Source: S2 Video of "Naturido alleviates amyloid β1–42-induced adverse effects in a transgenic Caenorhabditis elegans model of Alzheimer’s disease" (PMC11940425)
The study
The authors use transgenic C. elegans that make human amyloid β 1-42 (Aβ) in neurons after a shift from 16°C to 23°C, as a model of Alzheimer's disease. They test whether Naturido, a cyclic peptide from a medicinal fungus grown on silkworms, changes the worms' behaviour.

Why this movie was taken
It illustrates the locomotory activity assay, in which body bends are counted during 10 s of forward locomotion on agar without food under a dissecting microscope. There are four labelled conditions: CL2122 (control, no Aβ) and CL2355 (neuronal Aβ), each without or with Naturido (50 nM in the assay). Worms were grown at 16°C for 48 h, then at 23°C for 72 h (methods; a figure legend says 48 h). The movie opens on a title card. The last frame is a 4 × 4 grid, one condition per row with its own border colour and four clips per row; the layout in between was not checked. The large number on each clip is presumably the body-bend count; the small clock reads 0:10.00 at the end. No fluorescent marker is described; no scale is given.

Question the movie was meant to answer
How does the rate of body bending compare between the two strains, with and without Naturido?

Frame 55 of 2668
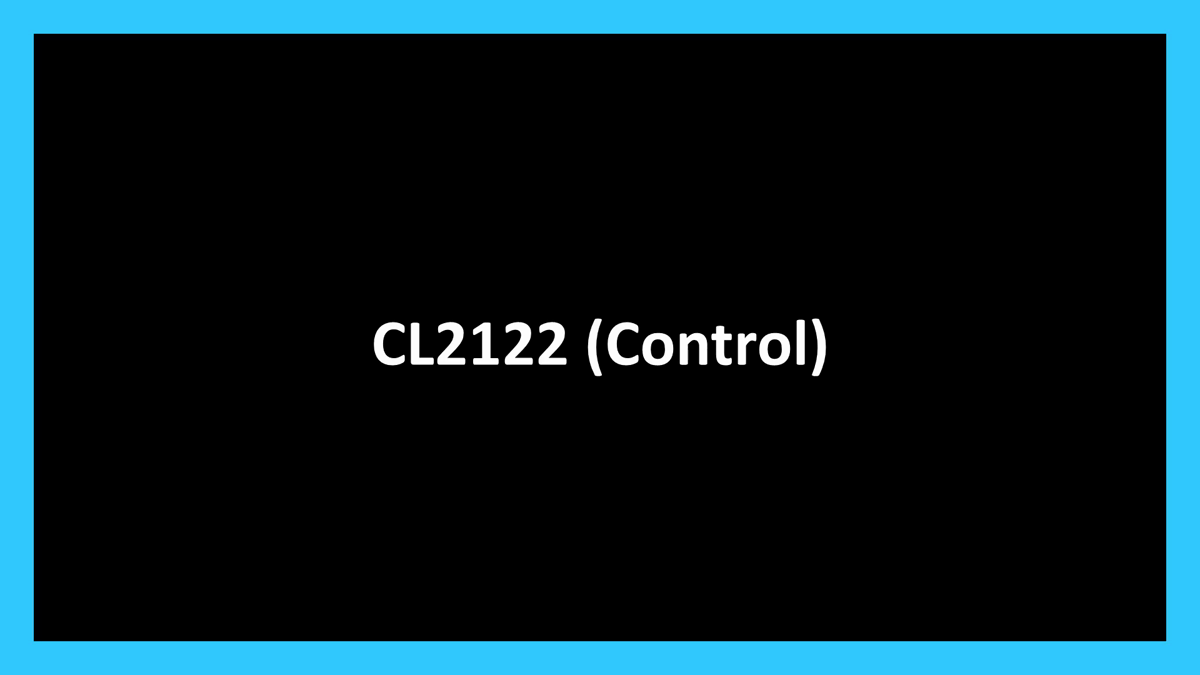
The worm about to be filmed crawls by passing dorsoventral bends from head to tail. In *C. elegans* generally, command interneurons such as AVB engage B-type cholinergic motor neurons, which contract body-wall muscle on one side while GABAergic D-type neurons relax the opposite side. Stretch feedback carries each bend backward, and the body pushes against the agar. Counting bends over 10 s therefore reads the output of the whole chain, from neurons to synapses to muscle. Removing food matters because well-fed worms slow down on bacteria through dopamine signalling.

CL2355 makes Aβ 1-42 in neurons after the shift to 23°C. In this type of strain, warming disables an RNA-surveillance factor (SMG-1), so the transgene's message is no longer destroyed. If Aβ impairs neurons or synapses, bending should slow; the test is whether Naturido changes that. A bend count alone cannot distinguish neuronal damage from weaker muscle or poorer general health.

No worm is visible yet, so nothing can be said about movement. The title card names CL2122, the control without Aβ, and mentions no Naturido, so the first clips will probably give the untreated baseline at the same temperature, against which the other three conditions can be judged.

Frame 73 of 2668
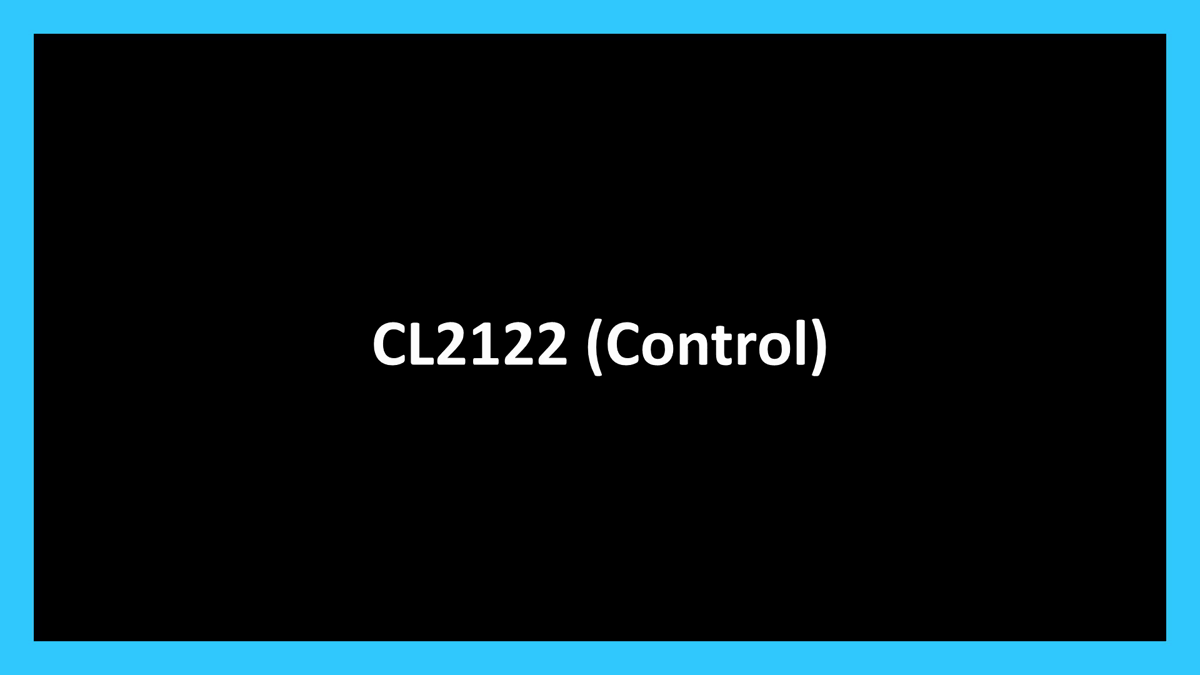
No worm has appeared yet: the title card for CL2122, the control strain without Aβ, is unchanged, so this interval says nothing about how the animals move or how fast their motor circuit is cycling. The 10 s count has not begun, and the card's duration is editing time, not a pause in the worm's behaviour.

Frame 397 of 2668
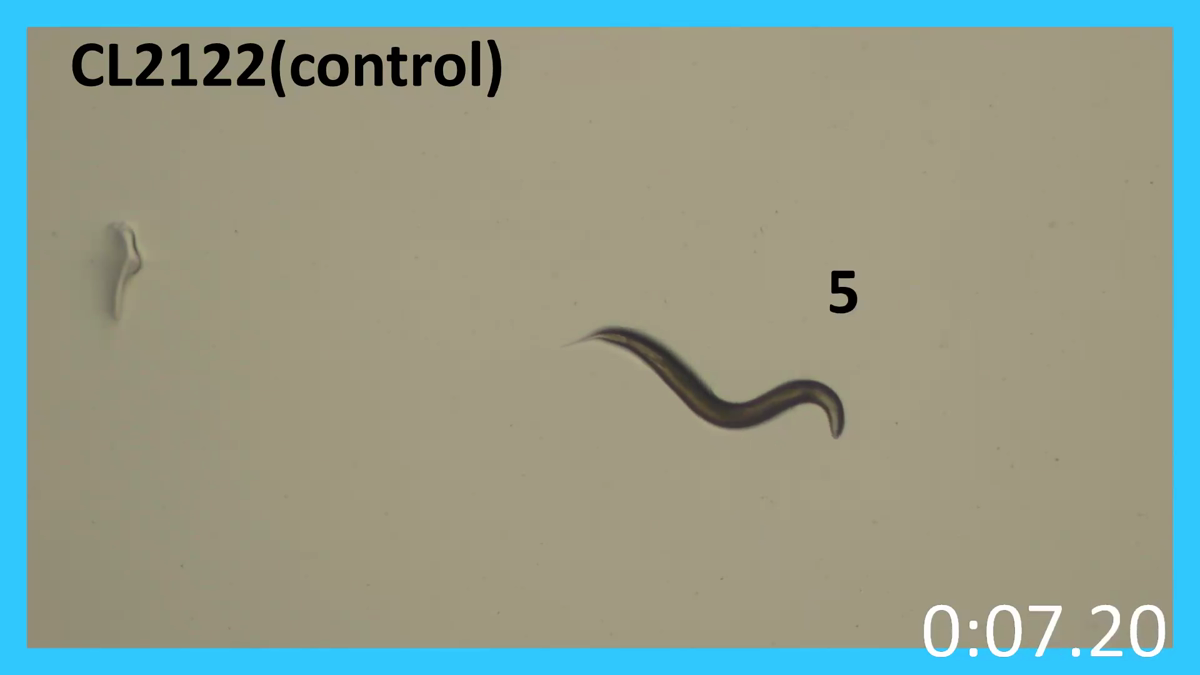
The control worm is crawling steadily forward, its motor circuit alternating between the two sides of the body. The blunt head leads and the tapered tail follows, and the animal advances about one body length between 1.20 and 7.20 s without reversing. Each bend forms behind the head and shifts toward the tail. A bend about a third of the way along the body at 3.62 s lies just behind mid-body by 4.95 s, yet later bends of this kind stay almost fixed on the agar while the body slides through them. This low slip means the muscle wave is being converted efficiently into thrust.

The count rises from 1 to 5 over these 6 s, about one every 1.5 s. The head is flexed to the same side at both counts and swings to the other side in between, so each swing to one side probably scores as one bend, making a full cycle about 3 s. This is one animal, so it gives only a first sample of the Aβ-free, untreated baseline.

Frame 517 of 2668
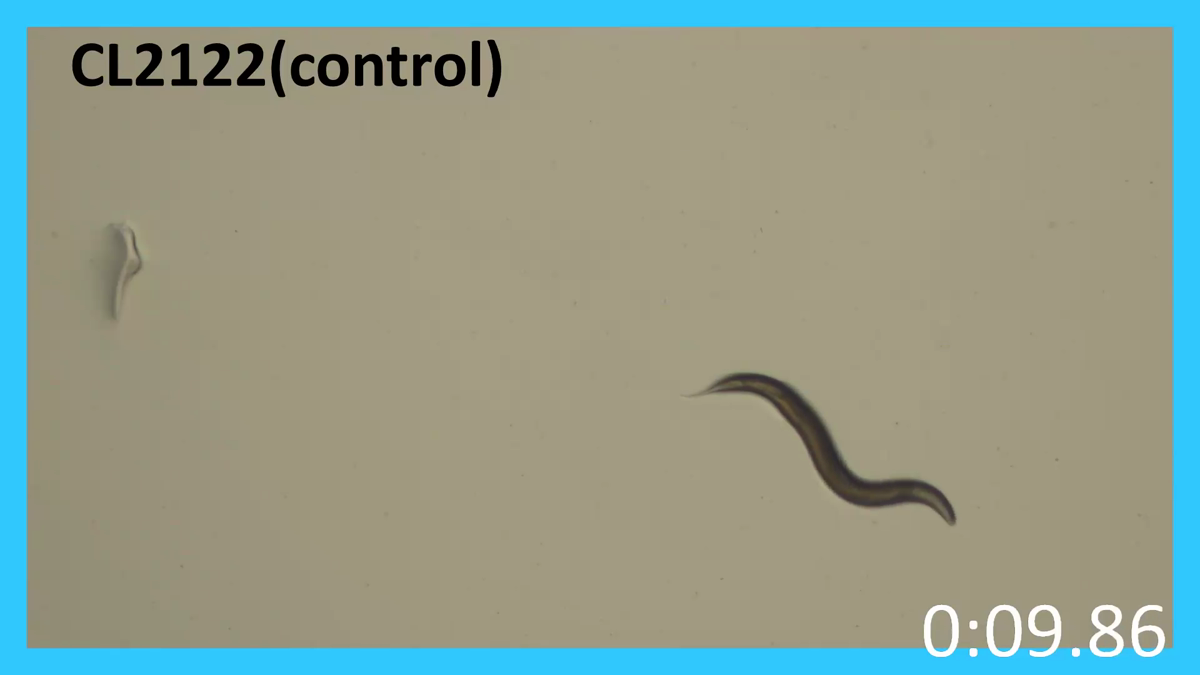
The control worm keeps its rhythm and its forward speed. The head crosses from one side to the other at about 6.5, 8.0 and 9.5 s, so each half-cycle still takes about 1.5 s, and the trunk alternates on the same schedule. Count 6 is displayed about 2 s after count 5, but that gap lies in when the number was added: the sixth swing had begun about a second before it was scored. Each side-to-side swing still scores one bend.

The head flexes further to one side than to the other, by roughly 100° against 60°, and the bend begun there moves back past mid-body by 9.86 s with modest slip on the agar. The body follows the head into a shallow turn. Head motor neurons such as SMD and SMB shape such steering in other studies, so this asymmetry is probably a steering bias rather than weak muscle. Supporting this, the worm covers a little over 0.4 body length in 2.7 s, close to its earlier speed.

By 9.86 s the head has already flexed back, starting another swing. Six is the last count seen, though a seventh could still be scored before 10 s.

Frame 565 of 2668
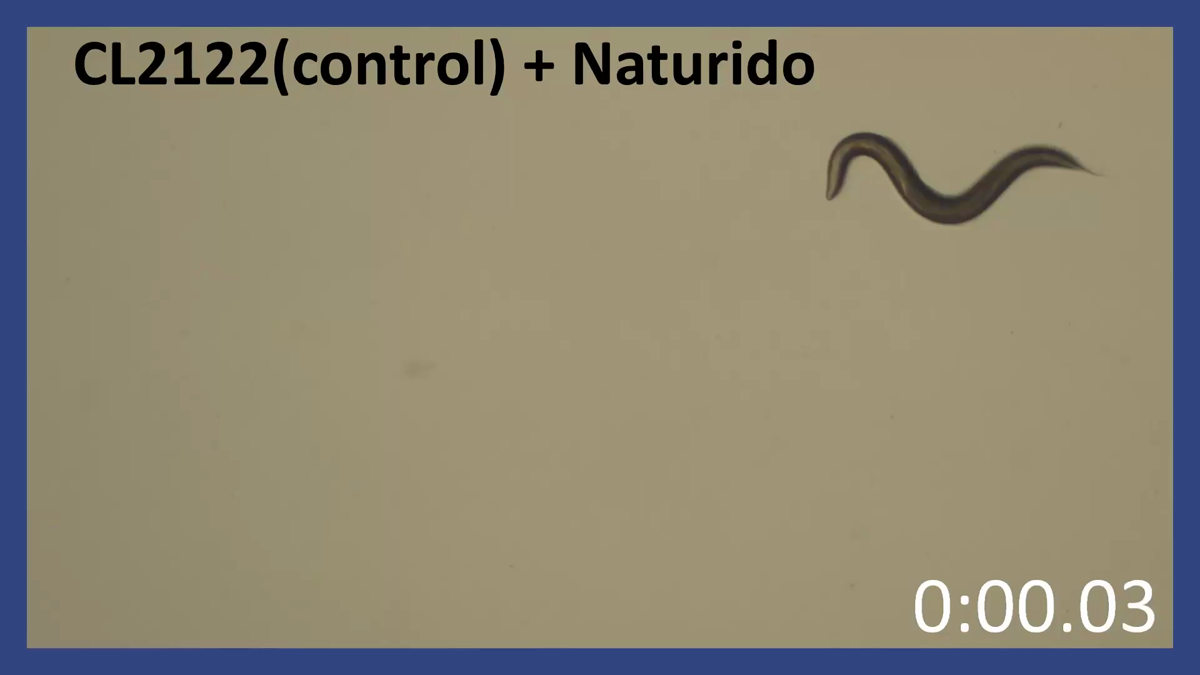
The control worm completes its tenth second still bending, and its final score is 7, so this Aβ-free, untreated animal averages 0.7 bends per second, or about 3 s per full cycle. Between 9.86 and 10.00 s the head flexes more sharply while the trunk barely changes shape, so the seventh bend is scored at the head, before it can travel along the body. The head had crossed sides only at about 9.5 s, on its usual 1.5 s schedule, so this animal shows no weakening late in its clip. Because the cutoff catches a bend in progress, a one-bend difference between animals means little.

The next worm is the same strain given Naturido, which tests whether the peptide alters movement when no Aβ is present. At 0.03 s its head is strongly flexed, with an opposite bend at mid-body, so its muscles can form alternating bends. Its curves look deeper than the untreated worm's, but one posture shows neither bending rate nor a drug effect.

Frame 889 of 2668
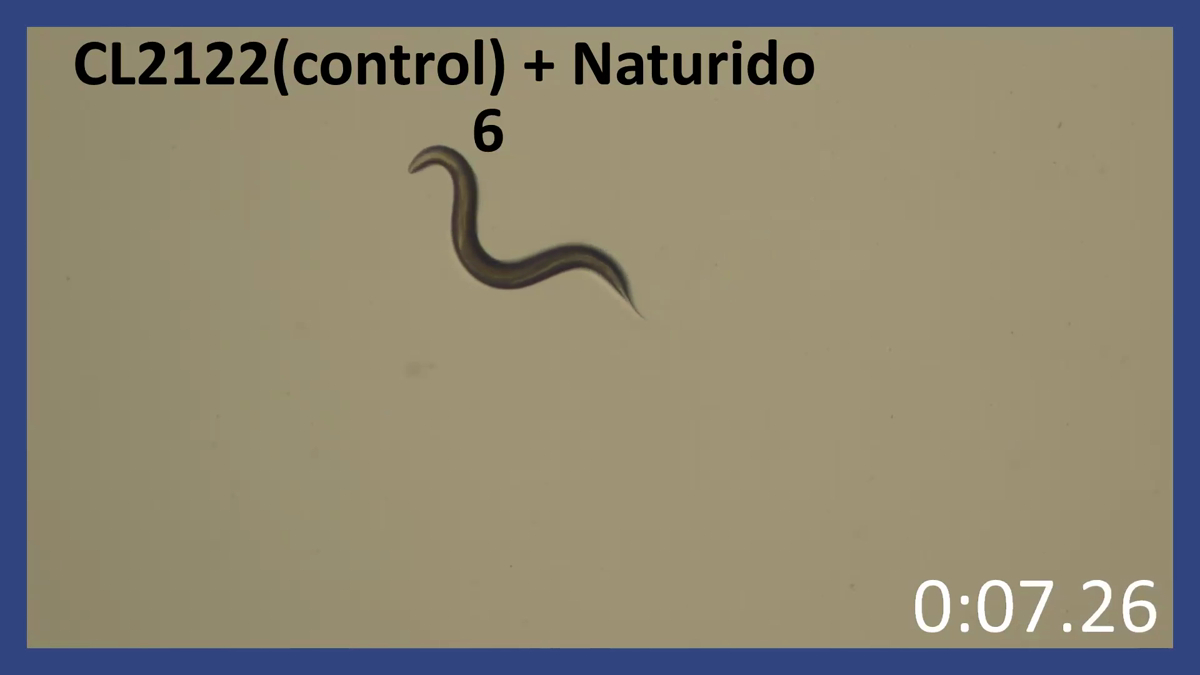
The Naturido-treated control worm is crawling forward with a regular rhythm, so its motor circuit works normally, at least in this animal. The head flexes to alternate sides, each half-cycle taking 1.1 to 1.35 s, and the count rises from 1 to 6 between 1.26 and 7.26 s. That is about 1.2 s per bend and 2.4 s per full cycle, which again fits one score per side-to-side swing.

The bend just behind the head at 3.60 s sits at mid-body by about 4.9 s and near the tail by 6.03 s, while staying almost fixed on the agar. The body therefore slides through its own curve with little slip. The path veers one way and then the other, which probably reflects shifting head-muscle bias.

Bending is somewhat faster than the untreated worm's 1.5 s per bend, and forward progress is slightly greater, about 1.3 body lengths in 7.2 s against a rate that would give 1.1. Naturido shows no obvious harm here, but one worm cannot separate a mild stimulation from individual variation.

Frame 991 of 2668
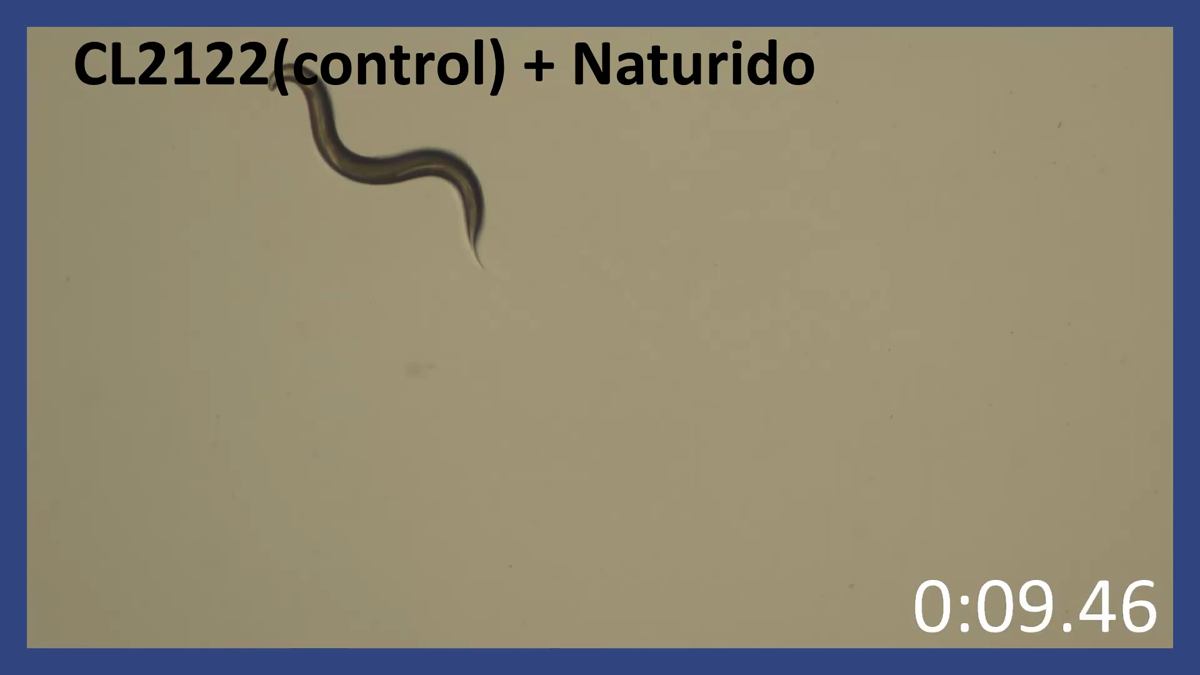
The Naturido-treated control worm completes another full bending cycle in about 2.2 to 2.5 s. At 9.46 s it has almost the posture it had at 7.26 s, but about 0.45 body length farther forward. This matches its earlier 2.4 s cycle, so its motor circuit shows no sign of slowing late in the clip.

The two half-cycles are about equal. The head crosses to the other side at about 7.95 s for count 7, scored by 8.46 s, and its tip is already flexing back by 9.16 s. The bend behind the head at 7.26 s reaches the rear third of the body by 9.46 s, almost fixed on the agar, so thrust remains efficient.

This worm has matched the untreated worm's final score of 7 with time left. The renewed head flexion should earn an eighth bend, though none is seen scored yet. A lead that small would not demonstrate a drug effect.

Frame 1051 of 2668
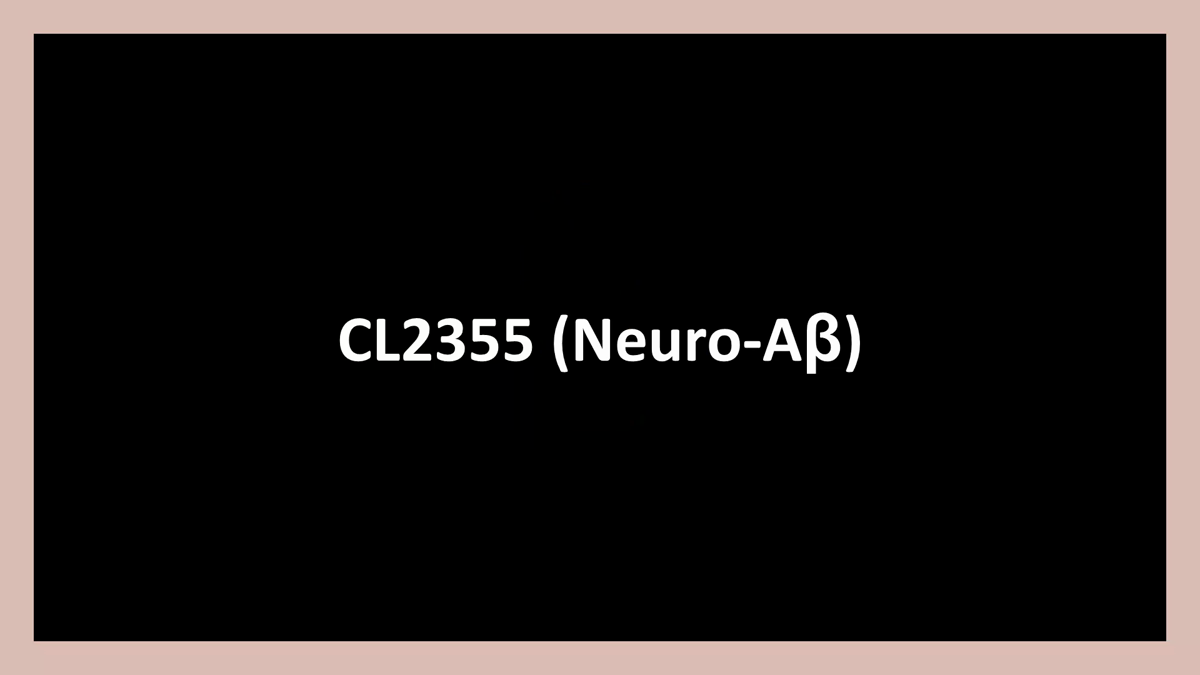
The Naturido-treated control worm finishes its count with the rhythm intact. Its eighth bend, scored by 9.70 s, confirms that the renewed head flexion would count. By 9.93 s the head is extending, and in its last view it begins to curve the other way while the flexion passes back into the neck. Anterior muscle therefore hands the bend to the next segment without a pause. The plate was shifted under the lens, but relative to a mark on the agar the worm is still advancing.

Eight bends give 0.8 per second, or about 2.5 s per full cycle, against seven for the untreated control. That one-bend gap lies within the counting uncertainty, so Naturido neither clearly stimulates nor impairs these Aβ-free animals.

The title now names CL2355 without Naturido. If neuronal Aβ disturbs motor output, this worm should score well below 7 or 8, but no animal is visible yet.

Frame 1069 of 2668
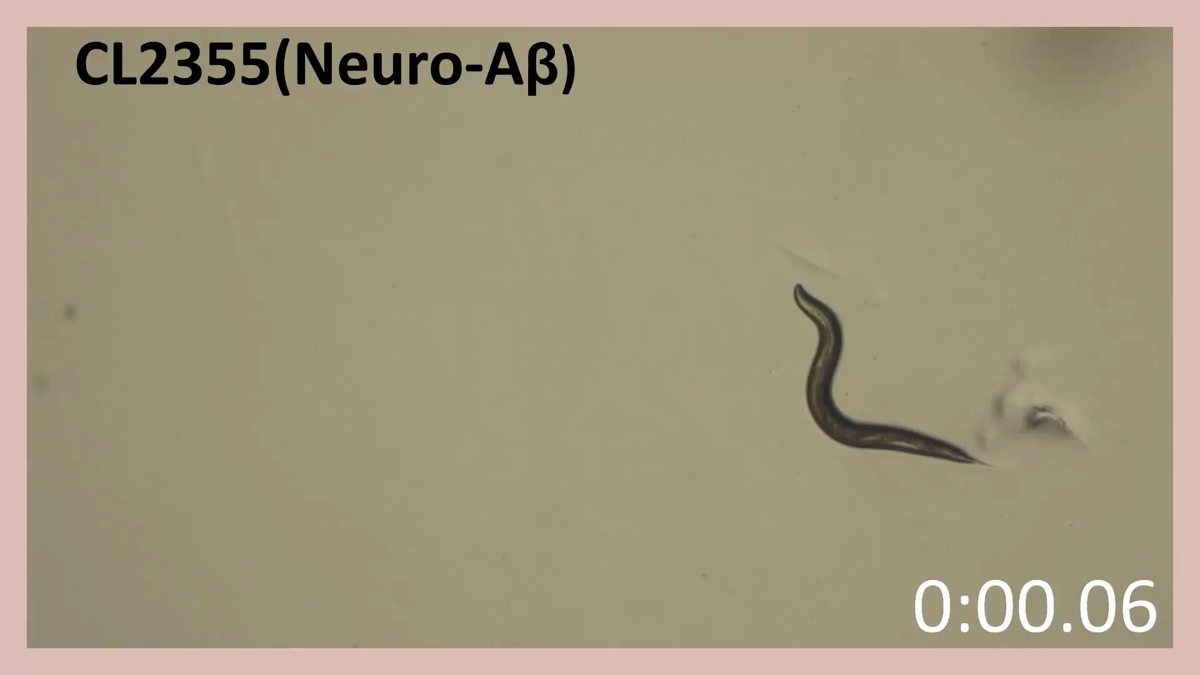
The Aβ-producing worm begins its count with its motor circuit still able to set up opposing bends. At 0.06 s the neck curves one way and the mid-body the other, while the rear third is nearly straight to the pointed tail. Muscles on opposite sides are therefore contracting at different body levels, or have done so recently. In CL2355, a pan-neuronal promoter (*snb-1*) drives Aβ, so muscle is not the intended site of damage, and a coordinated posture does not rule out a neuronal defect.

If Aβ weakens transmitter release or neuronal excitability, the effect could appear as longer intervals between bends rather than as lost bends. A stationary worm can also hold such a curve on agar, so this single view does not show that a wave is travelling. The tail lies beside a gouge in the agar, perhaps left by the transfer pick; recent handling could briefly arouse the worm. No bend has been scored yet.

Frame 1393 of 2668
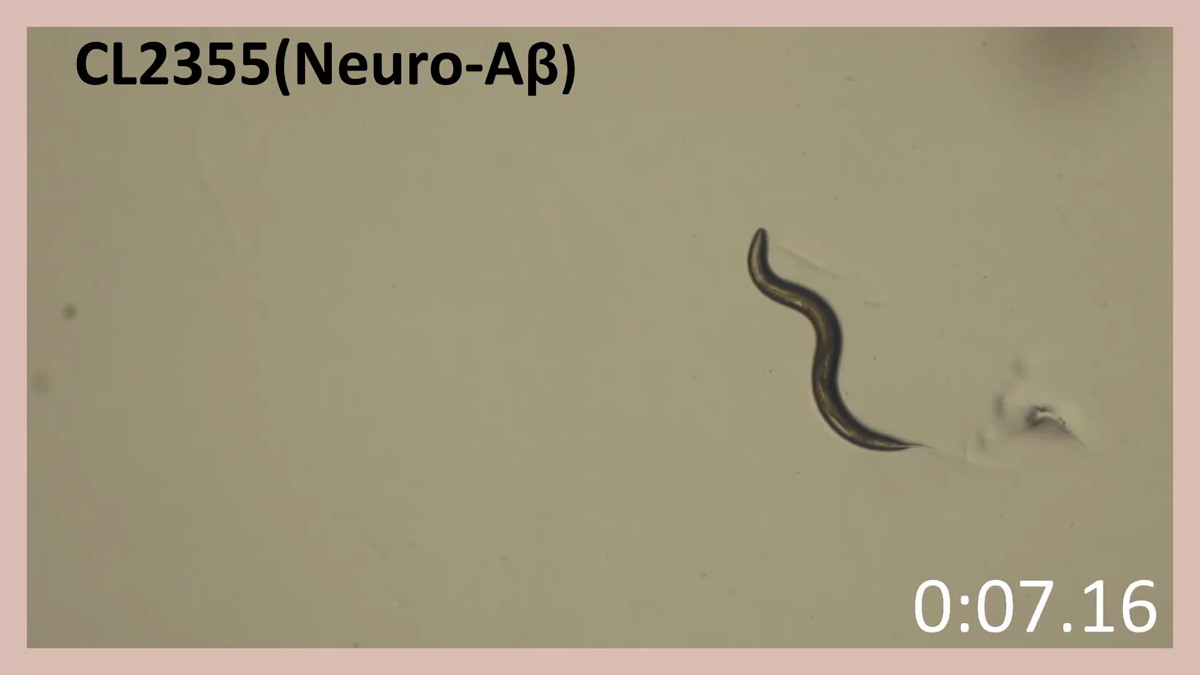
The Aβ-producing worm is still generating and passing back bends, but far more slowly than either control animal. Its head swings to one side for bend 1, scored at about 2.2 s, and crosses to the other side at about 3.9 s for bend 2, scored at about 5.4 s. That is 3.2 s between bends, roughly twice the controls' interval or more. It has scored only 2 by 7.16 s, when the controls had reached 5 or 6, and its head has not yet crossed back.

The neck bend takes 7 s to move from about one-seventh to just over a third of the way along the body, a shift the controls made in about 1 s. It stays nearly fixed on the agar, so thrust is not being lost to slip; the worm gains only about a fifth of a body length because the wave is slow. Its curves remain deep, so body-wall muscle can contract. Weak drive from command or motor neurons, or altered arousal, is therefore a likelier cause than outright muscle failure, though general ill health would look similar. Any arousal from handling is not evident. This is one worm.

